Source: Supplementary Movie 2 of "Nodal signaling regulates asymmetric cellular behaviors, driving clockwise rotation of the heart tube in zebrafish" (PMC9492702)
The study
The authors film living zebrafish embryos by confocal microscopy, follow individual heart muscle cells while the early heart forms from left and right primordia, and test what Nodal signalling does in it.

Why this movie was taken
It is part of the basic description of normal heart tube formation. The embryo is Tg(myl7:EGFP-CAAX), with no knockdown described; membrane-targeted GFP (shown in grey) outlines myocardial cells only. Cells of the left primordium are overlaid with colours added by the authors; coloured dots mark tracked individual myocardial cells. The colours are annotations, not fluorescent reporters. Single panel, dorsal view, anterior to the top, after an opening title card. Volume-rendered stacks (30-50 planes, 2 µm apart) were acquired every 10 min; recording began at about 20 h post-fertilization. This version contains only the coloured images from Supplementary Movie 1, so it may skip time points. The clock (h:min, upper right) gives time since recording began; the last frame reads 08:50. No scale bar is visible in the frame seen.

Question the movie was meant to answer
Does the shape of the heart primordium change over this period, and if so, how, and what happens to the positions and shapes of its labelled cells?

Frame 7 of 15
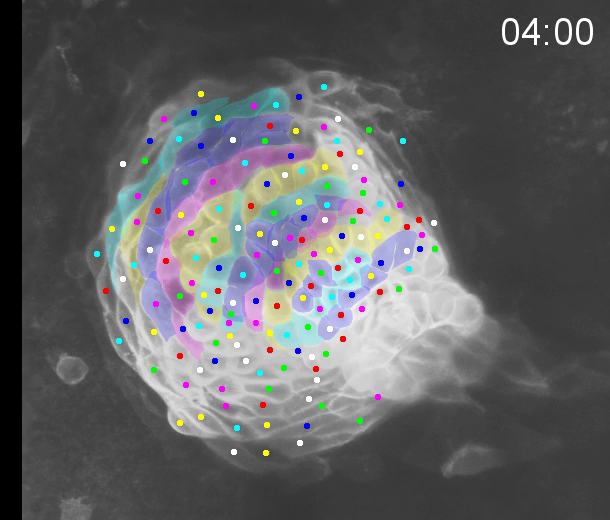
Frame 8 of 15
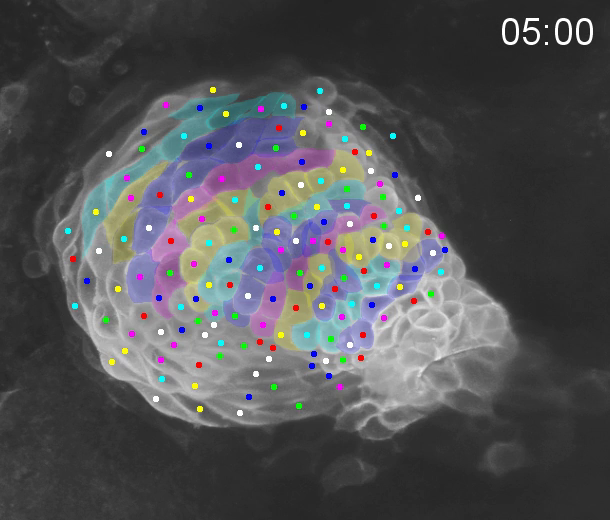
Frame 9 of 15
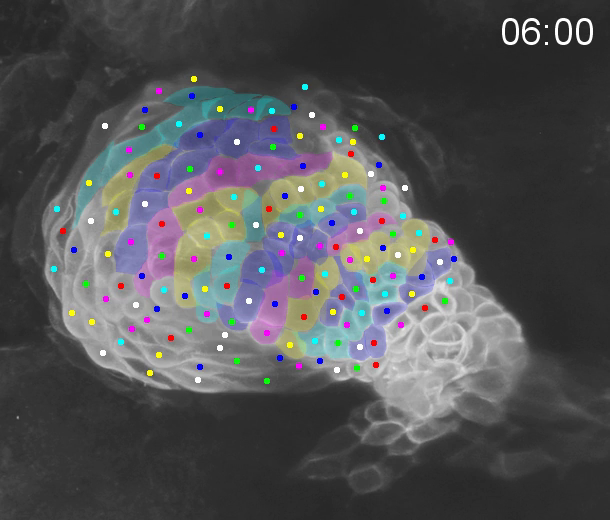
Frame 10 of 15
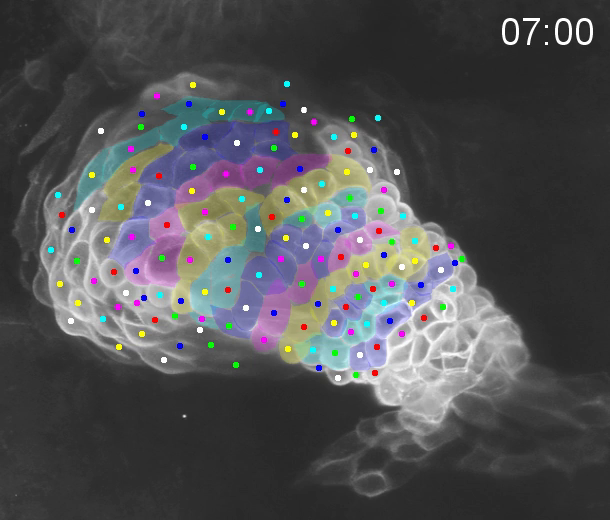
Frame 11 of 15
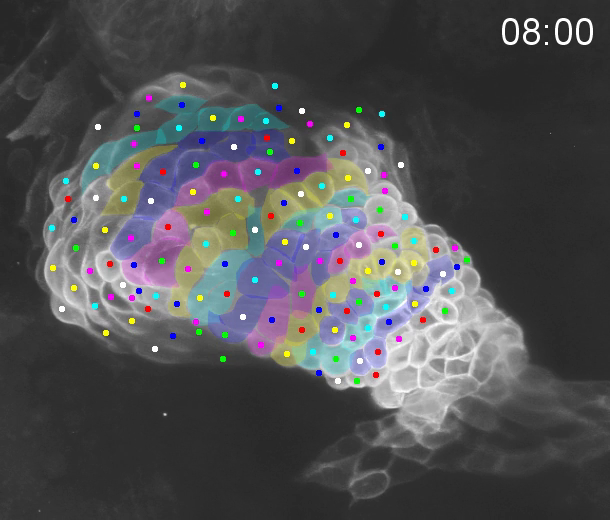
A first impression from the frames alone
A loosely arranged, dimmer GFP-positive tail persists beyond the arterial knob. From 04:00-05:00, separate polygonal and spindle-shaped GFP-positive outlines lie behind the compact knob. They spread into a tail and a small cluster that is still present at 08:50, outside the tracked set. Their looser packing and weaker membrane signal differ from the tube. Inference: they could be newly differentiating arterial-pole cells, right-primordium cells uncovered by rotation, or cells that failed to incorporate. Established work shows later addition of second-heart-field myocardium, but this would be an early visible source.

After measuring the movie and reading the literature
Loose, dim reporter cells fan behind heart tip
As the fish heart tube forms, a fan of dim, loosely packed cells carrying the heart-muscle reporter sits beyond its outflow end; they fit late-maturing heart cells already known to be added there, but their origin and fate were not tested.

The tests that would settle what these cells are - a progenitor marker, a lineage label, and imaging past 08:50 - cannot be run on these movies, and two weaker tests did not favour the preferred reading: only one of three tracked cells brightened, and none of three entered the tube.

The cells themselves are real. While the zebrafish heart disc becomes a tube, a loose fan of polygonal and spindle-shaped cells with weak membrane GFP lies beyond the compact arterial knob, outside the authors' tracked set. The 10-min version of the recording shows the first ones projecting or detaching from the right and lower-right rim at about 02:30-03:10, earlier than the first reader said, and the fan remaining to the end. All three followed cells were dimmer than the heart. The far-left one rose two- to threefold, the right one stayed flat and the one nearest the knob fell; all were nearly still for the last 160 min. Settings change at 04:10-04:20, so earlier intensities cannot be compared. The fan's visible area grew until about 06:10 and levelled, but it leaves the image and part of its border is suspiciously straight.

The fan is present in both normal embryos viewed as movies and in the one spaw morphant movie, where the heart stays at the midline and fans form on both sides, the left first. In that embryo rotation was not needed to expose the cells. The two cardia bifida movies show no obvious equivalent, though saturation makes that weak.

The best-supported explanation, at about 0.6, is late-differentiating arterial-pole myocardium switching on the reporter. The source says that 30-50 newly GFP-expressing cells join the venous periphery and the arterial pole within ten hours, and prints the fan in Figs 2, 5 and 7 and Supplementary Fig. 3 without describing it in the passages read. Felker et al., the nearest paper opened, describe a tbx1-reporter sheath at the same pole at 22 hpf, trailing outward and later activating myl7. EGFP may simply reveal faint expression that slow DsRed2 misses (inference).

The main rival, at about 0.25, is original ring cells left behind as the disc contracts; the earliest right-hand cells do touch the rim when first seen. Failure to incorporate also remains open.

The observation is confirmed; the first reader's choice among three origins cannot be decided here. This is mostly a glimpse of known arterial-pole addition. What is left as new is small: the faint cells' outlines, and their two-sided form in one embryo with Nodal knocked down.

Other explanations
1) Cells of the original right or posterior ring left behind or uncovered as the disc contracts and rotates (about 0.25). For: the first spindle and cell A are lost into the right and lower-right rim on back-tracing, at about 02:30-02:50; the source says the posterior right primordium involutes and becomes hidden. Against: cell B lies clear of the disc when it can first be followed, and in 1 of 1 spaw movie the fan forms on both sides without rotation. That argues against rotation as a requirement, not against contraction of the disc.
2) Cells that never incorporate, or pericardial or pharyngeal mesoderm with weak myl7 reporter activity (about 0.13). For: 0 of 3 tracked cells entered and all were nearly still for the last 160 min. Against: the movie ends too early to judge.
3) Autofluorescent or surface cells, or a crop artefact, for the whole tail (about 0.02). Isolated bright cells elsewhere look similar. Against: repeated site, linked polygonal outlines, contact with the knob. The straight edge affects only part of the visible border.

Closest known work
Nearest: PMC5962599 (Felker 2018, opened in passages). A sheath of tbx1-reporter cells at the arterial pole at 22 hpf, trailing outward to still bilateral progenitors, connected to the tube and gradually switching on myl7:DsRed2. Same place and stage; their cells are DsRed2-negative through 24-30 hpf, which slow DsRed2 folding may explain. Left as new: only membrane outlines of faintly myl7-GFP-positive cells there by about 23 hpf, and their two-sided arrangement in a spaw morphant.
PMC9492702 (source, opened): same cells visible, addition at the arterial pole stated, the fan not described in the passages read.
PMC7819464 (Mef2c, opened in passages): later addition at the arterial pole, to beyond 3 dpf, with EGFP-positive nucDsRed-negative new cells.
PMC10560569 (Wnt9, opened in passages): myl7:EGFP tube assembly; searched words gave no arterial tail.
PMC5247716 (isl2b, abstract only): anterior second heart field in zebrafish.

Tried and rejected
Brightness trends across the whole movie: rejected, settings jump at 04:10-04:20. Brightening as a shared property of the tail: not supported, 1 of 3 cells rose, 1 was flat, 1 fell. Entry into the tube: not seen, 0 of 3. Back-tracking before the jump: unreliable, the tracker wanders for B and C, and A merges with the rim at frames 27-28. Area growth: kept only as a guide, the tail leaves the field. Uncovering by rotation as a requirement: disfavoured by 1 spaw movie; uncovering by disc contraction is not excluded. Six literature searches gave no description of this exact fan.

